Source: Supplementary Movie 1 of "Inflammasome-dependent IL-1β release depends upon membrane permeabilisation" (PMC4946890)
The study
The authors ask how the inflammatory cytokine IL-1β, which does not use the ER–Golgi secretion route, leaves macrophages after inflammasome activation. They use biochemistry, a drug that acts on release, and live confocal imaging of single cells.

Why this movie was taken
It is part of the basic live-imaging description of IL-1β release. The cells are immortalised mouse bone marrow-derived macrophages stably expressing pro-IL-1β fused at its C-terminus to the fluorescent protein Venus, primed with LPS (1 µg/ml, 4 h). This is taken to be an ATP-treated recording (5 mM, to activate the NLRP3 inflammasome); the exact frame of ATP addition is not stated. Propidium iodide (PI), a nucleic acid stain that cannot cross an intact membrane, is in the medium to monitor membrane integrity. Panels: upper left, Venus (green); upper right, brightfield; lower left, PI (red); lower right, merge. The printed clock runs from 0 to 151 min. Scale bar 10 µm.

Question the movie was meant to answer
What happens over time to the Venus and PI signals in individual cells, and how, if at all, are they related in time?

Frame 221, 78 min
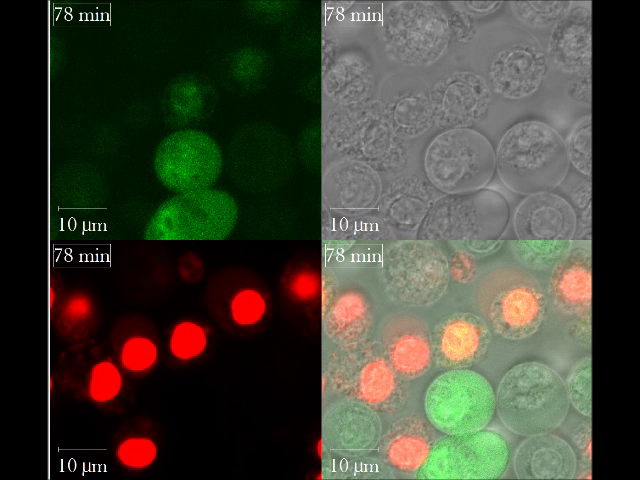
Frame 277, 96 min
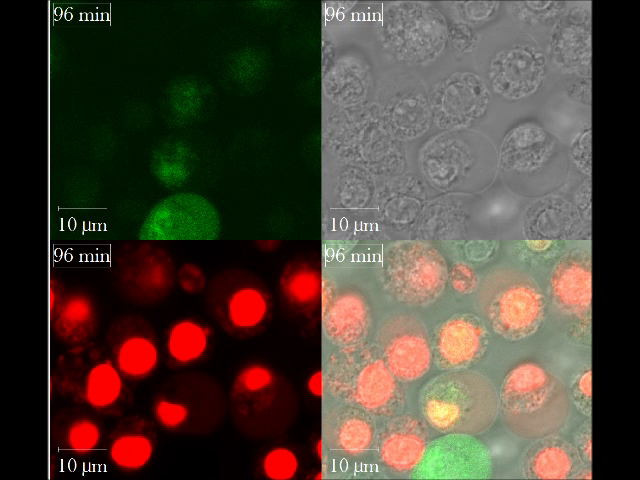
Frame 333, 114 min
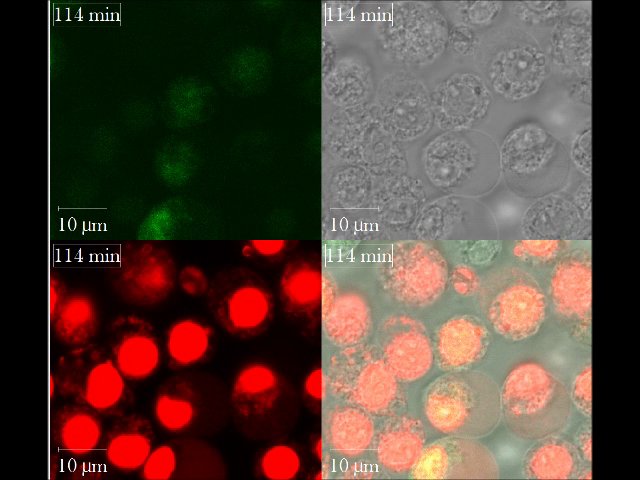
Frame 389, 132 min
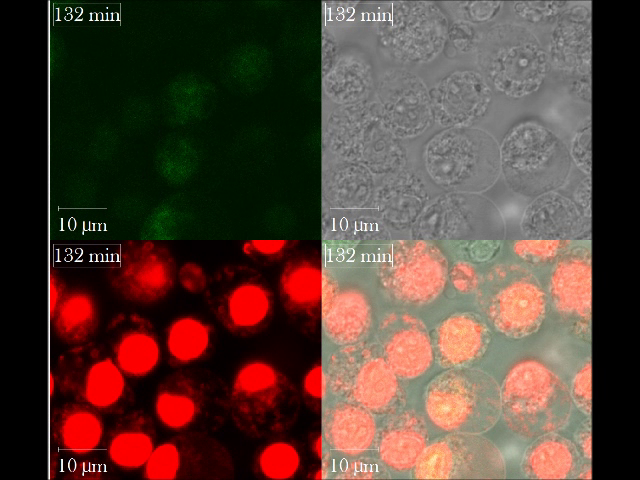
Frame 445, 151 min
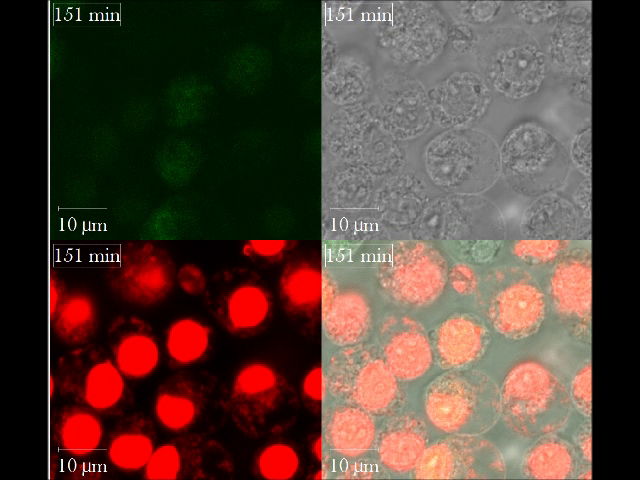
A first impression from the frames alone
RNA-like PI haze stays in the lobe long after IL-1β–Venus has drained: a possible size limit on exit. Seen: by about 96–97 min the central cell's lobe has lost nearly all Venus, yet an even PI haze fills it to a sharp edge while the medium stays dark. The haze persists to roughly 110–118 min. The upper right cell shows the same order from about 65 to 110 min. Established: PI is bright mainly when bound to nucleic acid, so unbound dye would not outline the lobe. Inference: bulky RNA complexes such as ribosomes may be held back while a soluble fusion protein leaves within minutes. That would favour pores or a sieving boundary over a wide tear. It could supply, within the same cell, evidence on pore type that the Venus–PI timing alone cannot give.

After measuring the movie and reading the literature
Dead macrophages keep a nucleic-acid-like haze inside
In five dying macrophages of one movie, material that binds a nucleic-acid dye fills the clear bubble of cytoplasm and outlasts the tagged IL-1β, but the movie cannot tell whether small holes hold it back or it is simply too bulky or sticky to leave.

What cannot be shown comes first. There is no RNase treatment, second dye, tagged ribosome or larger cargo here, so neither the identity of the stained material nor the size of the holes is tested.

When a macrophage in this movie fails, much of its cytoplasm sits in a clear balloon beside the granular cell body. In three of three Venus-bright balloons, tagged IL-1β drains with a time constant of 2-3 min, and a PI haze appears as it goes and stays. All five balloons measured hold haze with green near background. In the central and lower bright cells the haze decays with time constants near 58 and 36 min; a dim neighbour's stays flat for about 20 min.

The haze is real. It is flat to the brightfield edge, whereas light beside equally saturated nuclei without balloons is gone within 12-15 pixels. Near and middle points stain together in three of three balloons; far points lag by up to 1.3 min and plateau lower, so some nuclear contribution is not excluded.

The first reader missed a later step. In three of three cleanly measured balloons the haze becomes granular, 28-32 min after failure at one texture threshold and earlier at lower ones. Median signal falls in all three and by more than half in the lower cell, so material is lost as well as clumped. Organelles or debris could supply the granules.

Movie 2 limits the claim. Two of two balloons hold PI against a dark medium for over 90 min, but Venus there drains over tens of minutes, and neither shows the half-hour granulation. The no-ATP movie shows no PI in the frames viewed.

The best reading, inferred, is that cytoplasmic nucleic acid, probably ribosomes and RNA-protein complexes, stays because it is bulky, bound or gelled. The step to "pores rather than a tear" is not supported. Such material would outlast a soluble protein behind a wide hole too, and bulk LDH release in this same line reaches about 100% within an hour of ATP.

The paper plots one Venus and one PI trace per cell and does not discuss the haze in the passages read; the supplements do not show it. The nearest opened work, PMC10611922, already reports proteins to 200 kDa leaving ATP-killed macrophages while organelles stay; PMC5682879 reports size-dependent protein loss when lysis is blocked. What is left is a modest addition: retained PI-binding cytoplasm in the balloon, and its granulation in one movie.

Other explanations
1. Immobile, bound or gelled cytoplasm, no sieving. For: later granulation in place. Against: B and C lose signal (tau ~36, ~58 min). ~45%, the leading form of the best explanation.

2. Size sieving by gasdermin or small lesions. For: lobe edge persists; loss about 19-fold (B) and 33-fold (C) slower than Venus. Against: slow diffusion predicts the same; LDH and proteins to 200 kDa leave in bulk assays. ~20%.

3. Nucleic acid leaking from the nucleus. For: far points lag by up to 1.3 min and plateau lower; nucleus and lobe stain within about a minute. Against: near and mid points coincide in 3 of 3, and the haze is flat over most of the lobe. ~15%.

4. Non-nucleic PI binding (proteins, polyanions, membrane). A shell is disfavoured by flat profiles; the rest untested. ~15%.

5. Out-of-focus nuclear glow. Rejected as the main source. It can add near the nucleus. Under 3%.

6. For the granules only: organelles or debris moving in, swelling, or settling. For: bodies are granular, debris accumulates in gaps late, red in some R and D spots rises. Against: mottling arises across the lobe in C and B. ~40%.

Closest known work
- PMC10611922, opened by keyword, nearest: RAW cells, LPS + ATP; proteins of 5-200 kDa leave without size restriction, organelles stay, plasma membrane architecture retained. Same: selective retention in a corpse. Left as new: retained PI-binding material in the organelle-free lobe, and its later granulation in one movie.
- PMC5682879, opened by keyword: single-cell GFP and tdTomato loss within minutes, slower for larger protein and with LDH kept under glycine. Same: size-dependent exit. Differs: no retained cytoplasmic dye in passages read.
- PMC6294780, opened by keyword: balloon-like protrusions, swelling then contraction, broad protein release; no haze found.
- PMC11695261, not opened (abstract opening only): pyroptotic corpses crowned with F-actin filopodia.

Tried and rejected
- Nuclear glow: unlobed nuclei fall to background in 12-15 px.
- Bleaching as sole cause: R flat while C falls.
- Venus bleed-through: opposite time courses; dim cells show haze.
- A common clock event for granulation: onsets at 120, 124 and 140 min. R and C failed only ~5 min apart, so B is the main independent check.
- A fixed 30-min lag as a general rule: dropped, threshold-dependent and absent in Movie 2.
- "No gradient at arrival", stated untested in my first draft: now tested; near and mid coincide, far points lag by up to 1.3 min and plateau lower.
- "Mean signal mostly kept": narrowed to C and R means; medians fall in all three.
- A larger Movie 2 top-lobe ROI was discarded because nuclear-body texture contaminated it.
- Movie 2 after frame 387 as a lysis control: the view changes, no addition is documented in the passages read, and the background ROI may overlap a cell.
- First U and D texture ROIs: contaminated.
- Ten literature searches: no direct match.

